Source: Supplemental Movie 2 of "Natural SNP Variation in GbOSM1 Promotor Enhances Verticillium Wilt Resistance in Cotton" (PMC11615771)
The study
The authors study GbOSM1, an osmotin (pathogenesis-related protein 5 family) from the cotton Gossypium barbadense, and its possible role in defence against the soil-borne vascular fungus Verticillium dahliae. Part of the work asks where the protein sits in plant cells.

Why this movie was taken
It is one of two movies (S1 and S2) following GbOSM1-GFP in living Nicotiana benthamiana leaf epidermal cells after transient expression by Agrobacterium infiltration. The two are cited together for cells with V. dahliae infection; this one is probably the infected condition and S1 the uninfected comparison, but the caption does not say so. Green is GbOSM1-GFP. Red is probably a co-expressed RFP membrane marker; the paper used tonoplast, plasma membrane and peroxisome markers, and which one is used here is not stated. Single merged confocal view. Grey arrows are printed in the frames, unexplained. Frame interval and scale are not given.

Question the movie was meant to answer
How does GbOSM1-GFP behave over time inside leaf cells, and does its movement differ with fungal infection?

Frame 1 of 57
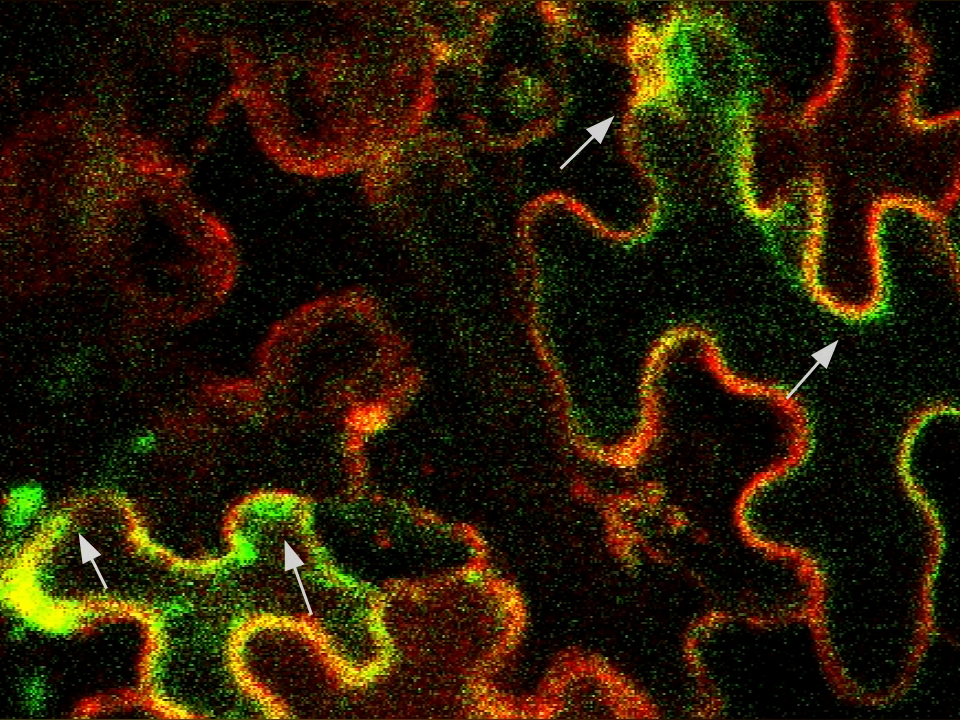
These are leaf epidermal pavement cells of N. benthamiana, whose lobes interlock like jigsaw pieces. A large vacuole fills each cell and presses the cytoplasm into a thin layer under the plasma membrane, where actin and myosin normally drive streaming of the ER, Golgi and other organelles. Osmotins are typically made on the ER and sent through the secretory pathway to the vacuole or the cell exterior, and many have antifungal activity. The movie asks where GbOSM1-GFP goes in this system and whether infection, probably present here, changes its movement.

At the start, GbOSM1-GFP lies mostly at the cell periphery, overlapping the presumed membrane marker along much of the wavy outline, while most cell interiors are nearly empty, as expected for vacuoles holding little fluorescent protein. Tonoplast, cortical cytoplasm and plasma membrane are too close together here to say which one carries it. Expression is uneven between cells, as is usual after Agrobacterium infiltration. In the strongest expressers, GbOSM1-GFP also gathers in thick patches inside lobes, some with little marker, so part of the pool is probably in cytoplasm or endomembranes next to the marked membrane. Several arrows point near these patches. No hypha is recognisable, and one frame cannot show movement.

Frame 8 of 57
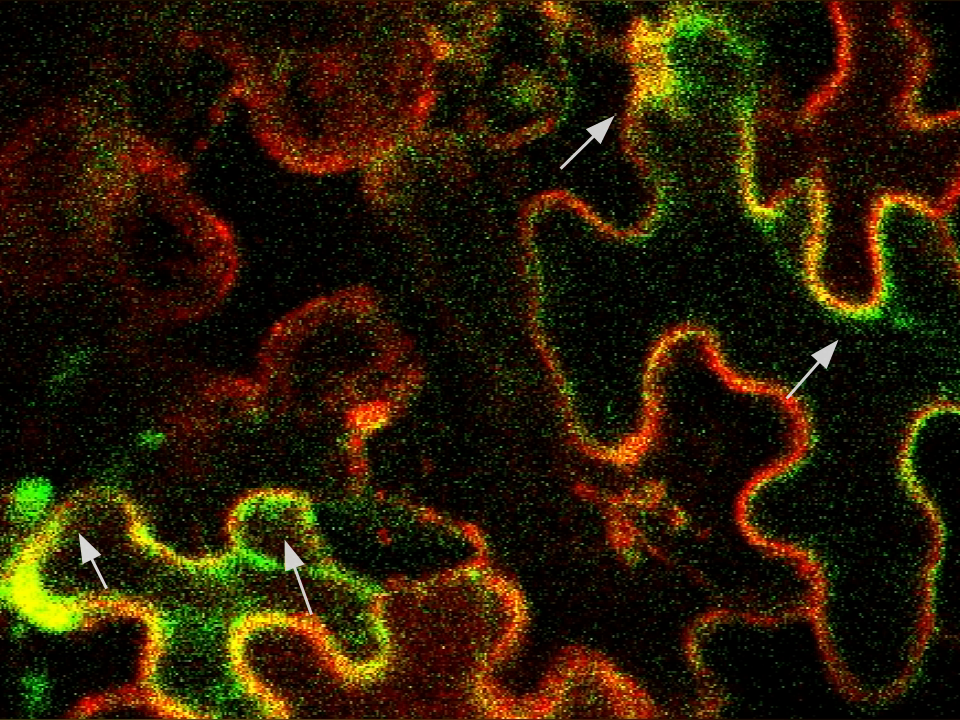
The cytoplasm carrying GbOSM1-GFP is being rearranged inside cells whose outlines stay fixed, which fits streaming rather than movement of the cells. In the arrowed rounded lobe, the dense GFP patch at one side of the neck first elongates, then draws out into a thin strand that by now crosses to the opposite side, while the layer under the lobe tip thins. This looks like a transvacuolar strand, a cytoplasmic bridge that actin and myosin normally build and remodel, although a sheet of cytoplasm drifting into focus could look similar.

The strand shows little of the red marker. A tonoplast marker should line such a strand, so this weakly favours a plasma membrane marker and places this mobile GFP pool in cytoplasm or endomembranes. In the large neighbouring cell, GFP also redistributes in the upper lobe, and a faint wisp now extends inward beside the other arrowed bend. None of this can yet be attributed to infection.

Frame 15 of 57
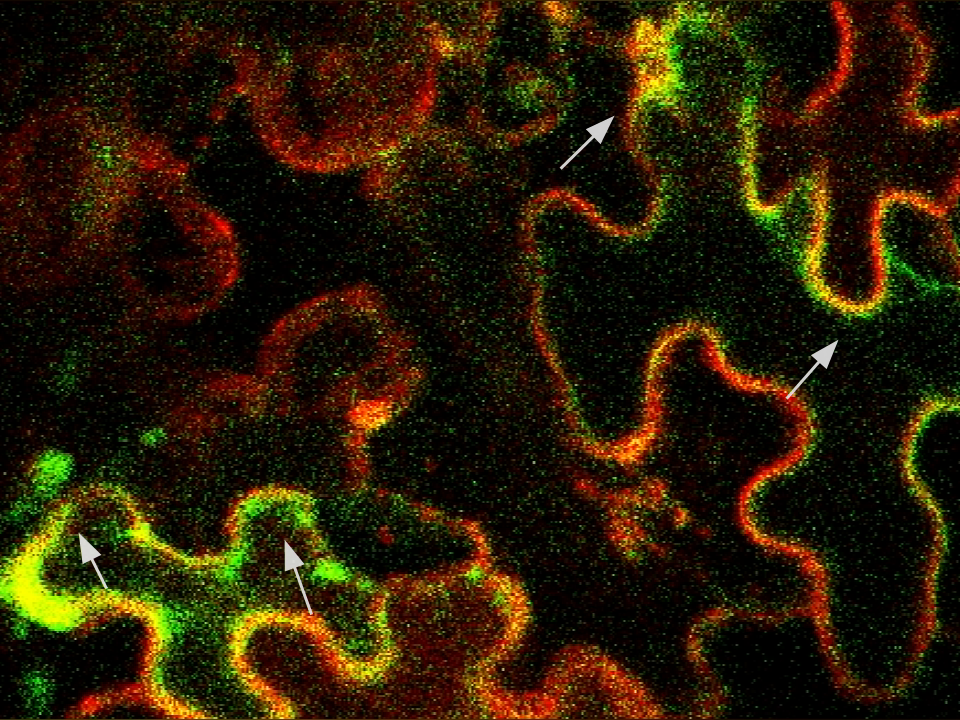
The cytoplasmic bridge across the neck of the arrowed rounded lobe proves short-lived. It thins and loses continuity, while GbOSM1-GFP builds up as a compact patch on the far side of the neck, opposite where the dense patch began. Actin-myosin streaming probably carried ER-rich cytoplasm across, although material leaving and entering the focal plane could contribute.

In the large cell, the wisp at the arrowed bend first thickens, then shrinks and is replaced by a thin strand anchored farther along the side of the bend. That fits a transvacuolar strand sliding along the cortex, or one strand replacing another. The marked outlines keep their shape and share only a slow common drift, and the mobile strands show little marker, which supports a mobile pool distinct from the marked membrane.

Just outside the strongly expressing cell, a rounded GFP-rich body advances along the cell's flank by a little more than its own width, then starts to slip back. Motion in both directions, far larger than the shared drift, means it is carried independently of the tissue. A small GFP-poor spot that gives signal in the marker channel travels at its trailing side, perhaps attached membrane or a plastid. The body may be a cytoplasmic clump, an ER aggregate or a nucleus; nothing here identifies it or ties its motion to infection.

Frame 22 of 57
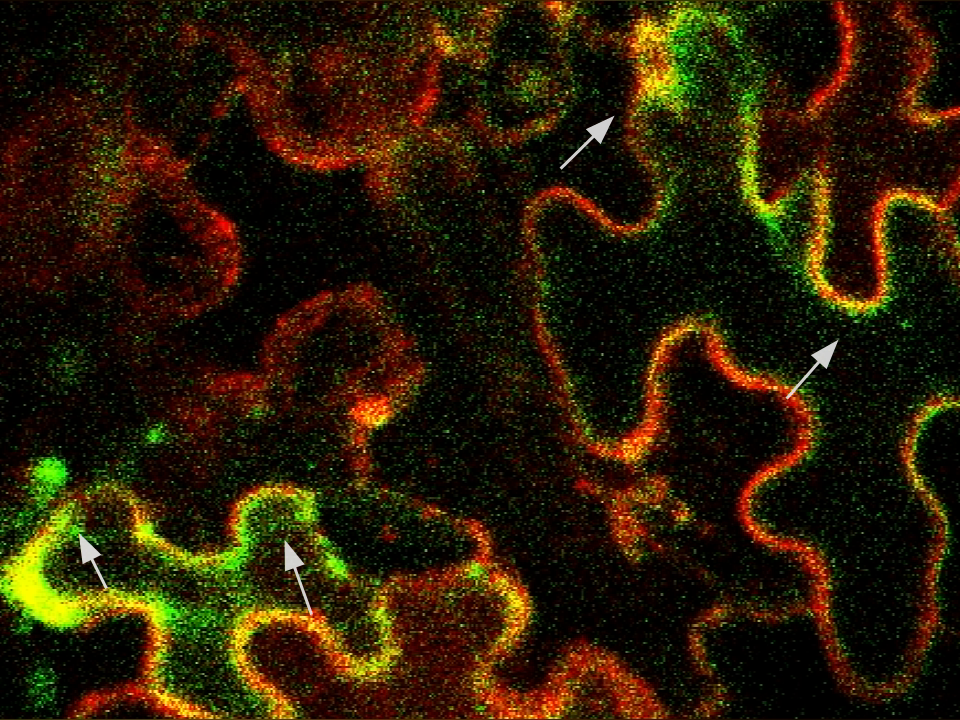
Streaming continues to reshape the cytoplasm at several sites in cells whose marked outlines keep their shape. In the large cell, the thin strand on the side of the arrowed bend fades early and is gone well before the end of this interval, so it too was short-lived. On the other side of the same bend, the corner where it meets the neighbouring lobe fills with GbOSM1-GFP early and partly empties again. GFP also builds up in that cell's upper lobe, becoming a broader, hazy layer with a curved edge. The marker shows no matching increase, so a tissue-wide focus shift is unlikely, but cytoplasm may still be entering the focal plane from above or below.

In the strongly expressing cell, the compact patch that the bridge left on the flank of the arrowed rounded lobe flattens into a strip along the cortex, and GFP haze then spreads through the lobe itself. Actin-myosin flow is probably spreading ER-rich cytoplasm.

The rounded body slips back by part of its width, undoing some of its earlier advance, and then stays parked beside the cell. A reversal followed by a stop suggests that it lost its pull or was drawn the other way, rather than reaching a destination.

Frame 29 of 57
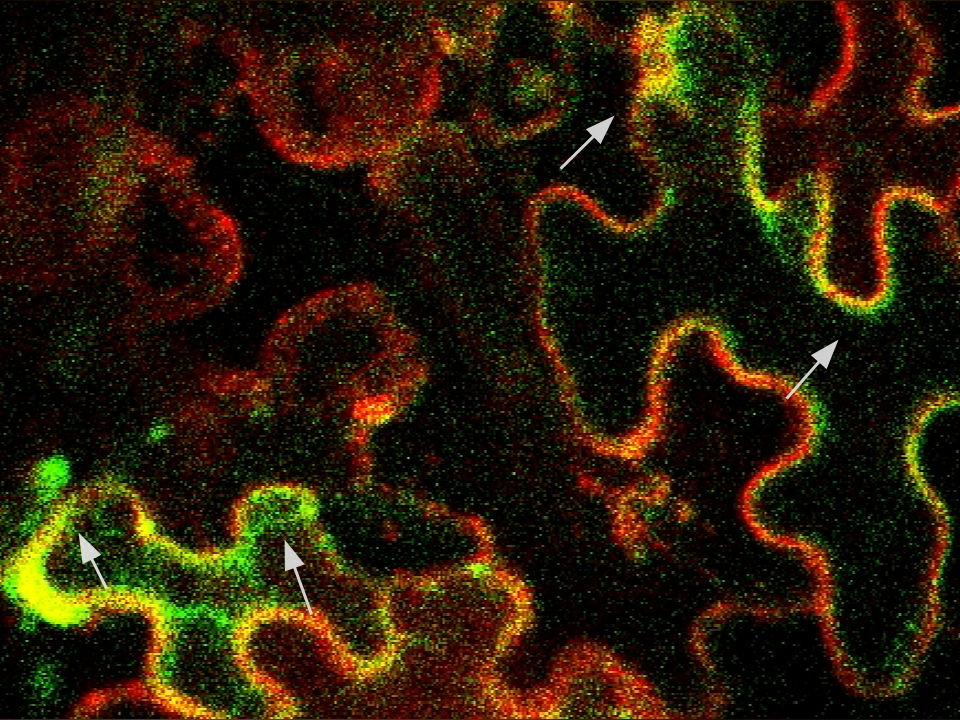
Streaming in the strongly expressing cell keeps moving GbOSM1-GFP around the same arrowed rounded lobe. The strip on its flank fades while GFP thickens at the opposite side of the neck and haze fills the lobe. A compact patch then builds at the lobe's far shoulder, and as the haze thins its inner edge sharpens into a thin arc across the base. The arc lies near where the earlier bridge crossed this lobe, so strands or sheets of cytoplasm probably form and dissolve here repeatedly as actin and myosin move ER-rich cytoplasm. The fading strip and growing patch may share material, but no continuous path joins them. Another GFP-rich strand sharpens across the cell's narrow waist, again with little marker.

In the large cell, the haze in the upper lobe thins, reversing the earlier build-up, while a short strand in the corner beside the arrowed bend gives way to a wider wedge of GFP. Flow between these sites is possible but was not tracked, and cytoplasm may be crossing the focal plane. The rounded body remains parked. Without the uninfected comparison, this looks like ordinary streaming.

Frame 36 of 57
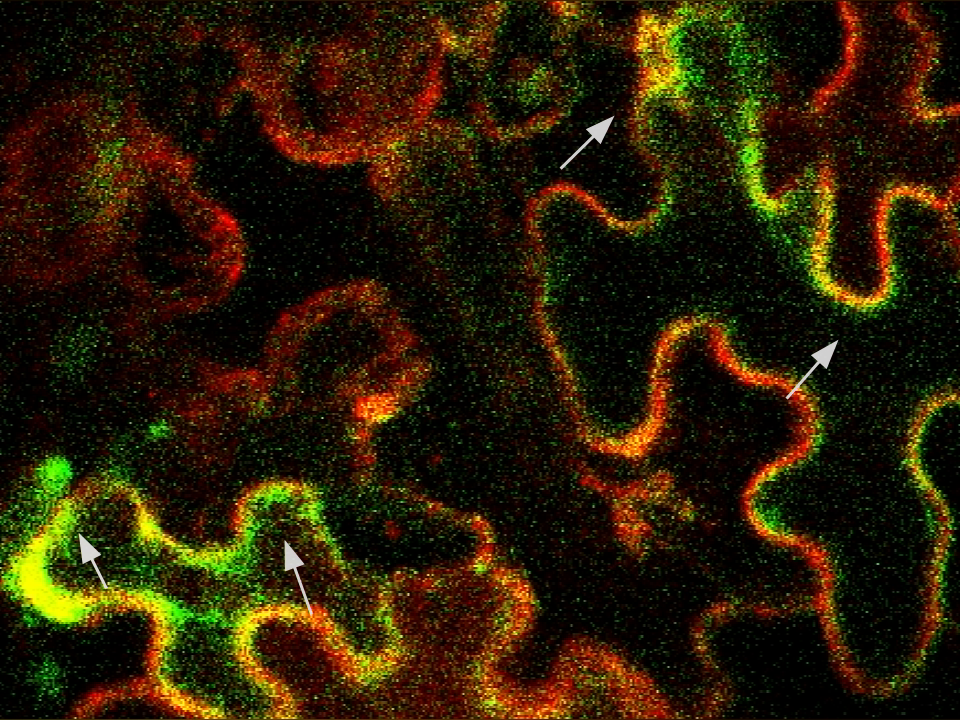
Streaming carries a packet of GbOSM1-GFP across and then along a part of the large cell that had been quiet. In its lower lobe, a faint haze along one flank is followed by a diffuse cluster in the lobe's interior. A dense patch then appears against the opposite flank, with a thin strand still trailing back across the lobe. The strand vanishes, the patch flattens along the cortex, and the brightness moves up the flank into the concave bend just above, reaching it about four frames after the patch formed. This ordered sequence is hard to explain by a sheet simply crossing the focal plane, so it is the clearest sign so far of directional cytoplasmic flow along a strand and then the cortex. The marker outline does not change, again placing this mobile GFP in cytoplasm or endomembranes, probably ER-rich.

Strand lifetimes differ. In the strongly expressing cell, the waist strand persists through most of the interval and weakens only late, while the arc across the arrowed lobe's base breaks up and GFP settles along its tip. In the corner of the large cell, the wedge thins, refills and thins again, and the cortex just above it brightens and dims at about the same time.

The rounded body stays parked, so mobility still belongs to part of the GFP pool.

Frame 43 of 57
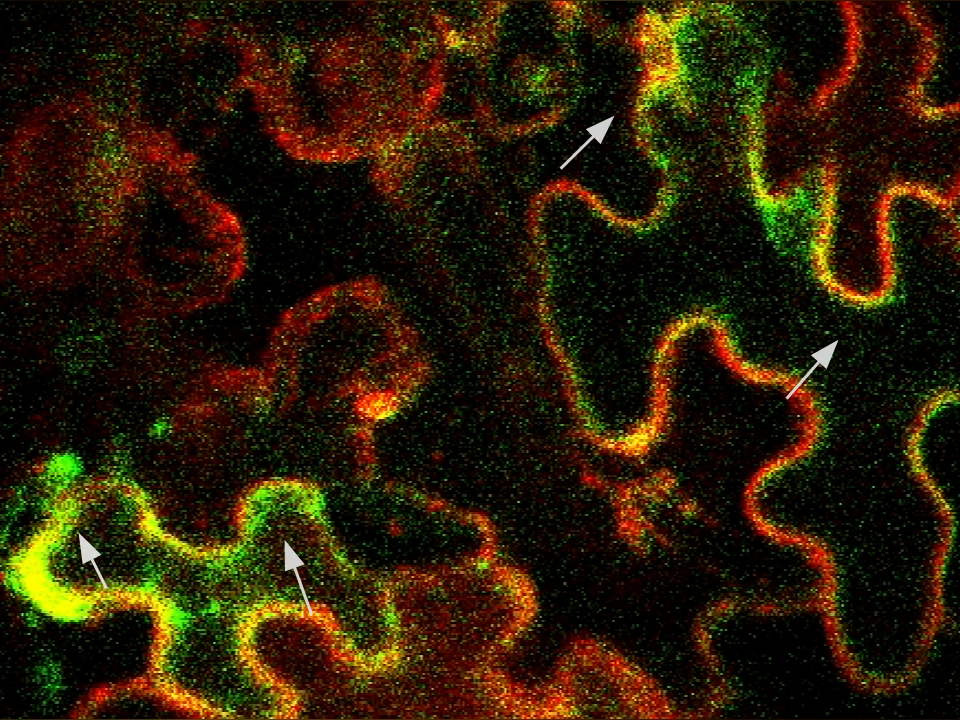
Streaming keeps shifting GbOSM1-GFP between the same few cytoplasmic sites. In the large cell, the corner wedge fills again and becomes a broad, dense triangle by the end of the interval. The bright stretch of cortex just above it strengthens over the same period instead of dimming in exchange, so GFP-bearing cytoplasm is probably entering this whole region from elsewhere, or from above or below the focal plane. The triangle again carries little marker. Such corners, where strands can meet the cortex, are plausible places for ER-rich cytoplasm to collect.

GFP haze also spreads across the upper lobe again, whereas the GFP packet delivered to the bend above the lower lobe disperses, so neither accumulation is a stable endpoint.

In the strongly expressing cell, the waist strand breaks into faint pieces, leaving a small patch at one anchor, so it was longer-lived but still temporary. The arrowed lobe's tip keeps its GFP cap. The rounded body stays parked at first and then begins to creep forward late in the interval. The marked outlines keep their shape. Nothing yet points to a directed response to the fungus.

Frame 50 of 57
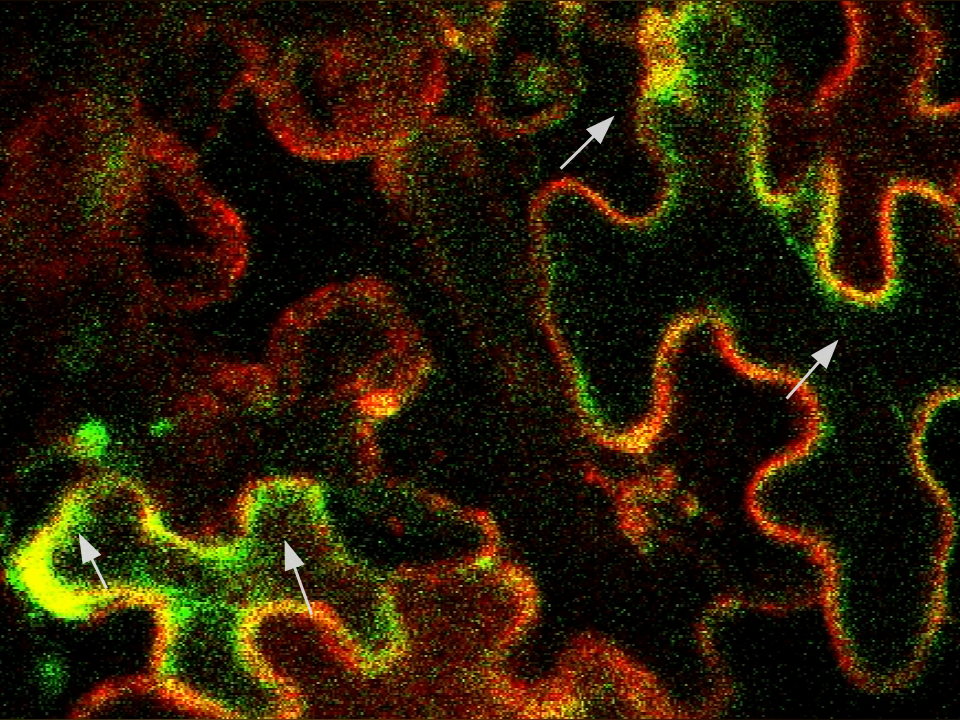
Flow sweeps a pulse of GbOSM1-GFP around the inside of the large cell's lower-left lobe. GFP thickens under the marked outline at the lobe's base and on the flank nearer the arrowed bend, concentrates at the base, and appears last on the opposite flank as the first flank returns to normal. The marker signal there does not change, so this is mobile cytoplasm or endomembrane beneath the membrane rather than a change of focus, and its order fits actin-myosin streaming along the cortex.

The rounded GFP-rich body keeps moving. It creeps at first, then travels faster past the tip of the strongly expressing cell's left arrowed lobe, covering a little more than its own width, while a smaller GFP spot nearby only shares the slow tissue drift. The spot seen in the marker channel still trails it. Stop-and-go transport fits intermittent actin-myosin pulling, but the body's identity remains unknown.

The dense corner triangle empties gradually, leaving a thin GFP strand along its former free edge. The vacuole probably fills the space as cytoplasm drains, although a sheet leaving focus could look similar. A faint strand also begins to cross the large cell's vacuole beyond the arrowed bend, and another briefly spans the neck of the left arrowed lobe. None of this shows a fungal effect.

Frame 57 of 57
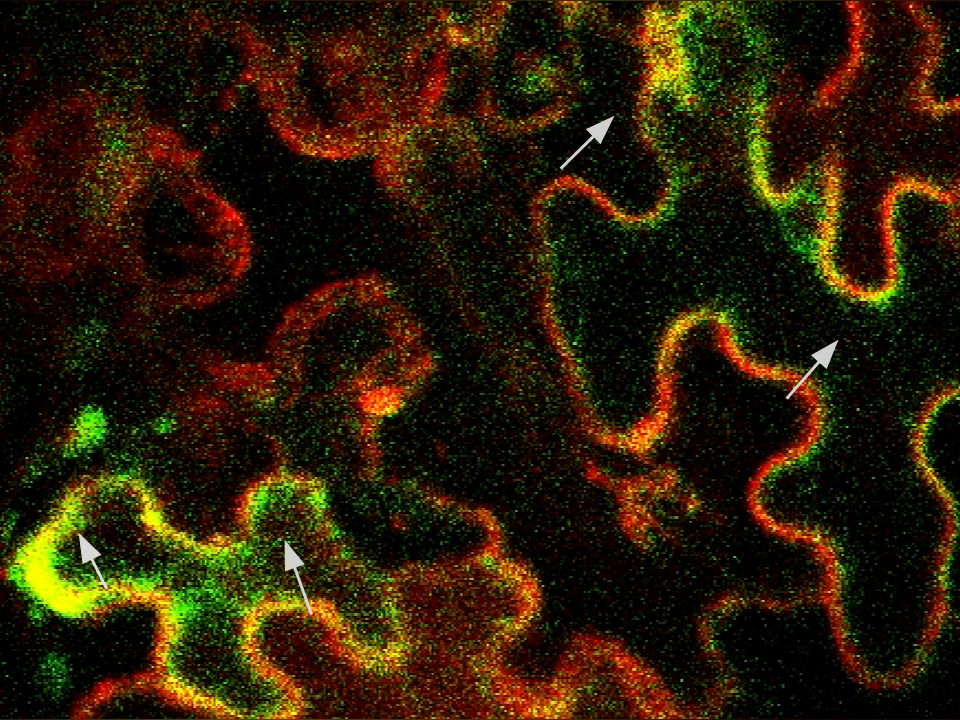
Streaming continues to the end, still moving GbOSM1-GFP through cytoplasm inside outlines that keep their shape. In the large cell, a fine strand crosses the vacuole from the tip of the arrowed bend toward the lobe opposite, becomes clearest late, and has almost gone by the last frame. The marker shows no comparable line, so this too looks like a transvacuolar strand carrying the mobile GFP pool. The strand bounding the emptied corner persists for most of the interval, then gives way to a hazy, only partly refilled wedge. The pulse in the lower-left lobe disperses, so it was temporary.

In the strongly expressing cell, a GFP-rich strand briefly joins the two sides of the waist and then blurs, and a thinner one crosses the neck of the left arrowed lobe. The rounded body makes one last quick shift and then parks again without a clear change of shape, another stop in its stop-and-go transport.

Overall, a peripheral GFP pool persists alongside a mobile pool, probably ER-rich cytoplasm. One dense crescent at the end of the strongly expressing cell has stayed bright from first frame to last, but it was already there at the start. The movie shows no recognisable hypha and no new lasting accumulation; testing an infection effect needs matched comparison with uninfected cells.

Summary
These leaf epidermal cells keep most cytoplasm in a thin layer around a large vacuole, crossed by temporary strands that actin and myosin normally remodel. GbOSM1-GFP shows a lasting peripheral pool and a mobile, marker-poor pool, probably ER-rich cytoplasm. Only frame numbers give timing.

In one rounded, arrowed lobe of the strongly expressing cell, GFP leaves one side of the neck (frame 1), bridges it (about 8) and gathers opposite (13–15). It then spreads through the lobe (22–25), forms a shoulder patch and a basal arc (26–29), and caps the tip by 43. In the large cell, a GFP packet crosses the lower lobe and moves up the cortex (30–36), and another pulse sweeps around the lower-left lobe (45–51). A corner there repeatedly fills and thins, is dense around 43, largely empties by 50 and partly refills by 55. A rounded body advances (8–13), slips back (14–19), parks until about 40, advances again (to 51) and parks. Cells keep their shapes and share one slow drift. Flow explains this best, although focal-plane crossing may contribute.

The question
The movie answers this partly. GbOSM1-GFP stays along the cell periphery, overlapping the presumed membrane marker, in frames 1, 15, 29, 43 and 57. Another pool relocates within the cytoplasm, most clearly in the ordered sequences of frames 1–15, 30–36 and 45–51. Overlap cannot separate plasma membrane from tonoplast or cortical cytoplasm, and these movements may be streaming rather than protein trafficking.

The infection comparison is not settled. S1, probably the uninfected cell, looks different: GFP sits mainly in large saturated bodies and many small bodies along thin marked outlines, with less marker overlap. Most keep their place over its 72 frames while a few shift or change shape. But S1 is one differently exposed field, neither movie is labelled, and the frame intervals are unknown, so neither the distribution nor the speeds can be credited to infection. S2 shows no recognisable hypha and no new, lasting accumulation. Matched, replicated recordings with known intervals are needed.

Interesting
First, a dense crescent at one end of the strongly expressing cell persists from frame 1 to 57 while nearby strands turn over. It may be trapped endomembrane, thick cytoplasm or an overexpression aggregate; S1 also has persistent dense bodies, so such deposits need not reflect infection. Persistence is clear; identity is uncertain, and saturation may exaggerate marker overlap. Photobleaching, lower expression and an ER marker would help.

Second, the rounded body moves, reverses, pauses and restarts, while a smaller nearby spot merely follows the tissue drift. A spot seen in the marker channel, membrane or perhaps a plastid, travels with it. The difference suggests active carriage of one and anchoring of the other. I am confident of the motion, not the mechanism. DNA and ER markers, chlorophyll imaging, z-stacks and latrunculin B would test it.

Third, GFP in the lower lobe reaches the bend above about four frames after a patch forms on the lobe's flank, so flow along the cortex is well supported there. The large cell's corner is less clear: it gains and loses marker-poor GFP, but the cortex just above does not consistently dim as it fills, so it may not be a reservoir feeding that cortex. Photoconvertible GbOSM1 and fast z-stacks could trace the routes; free GFP would test whether this is specific to GbOSM1.

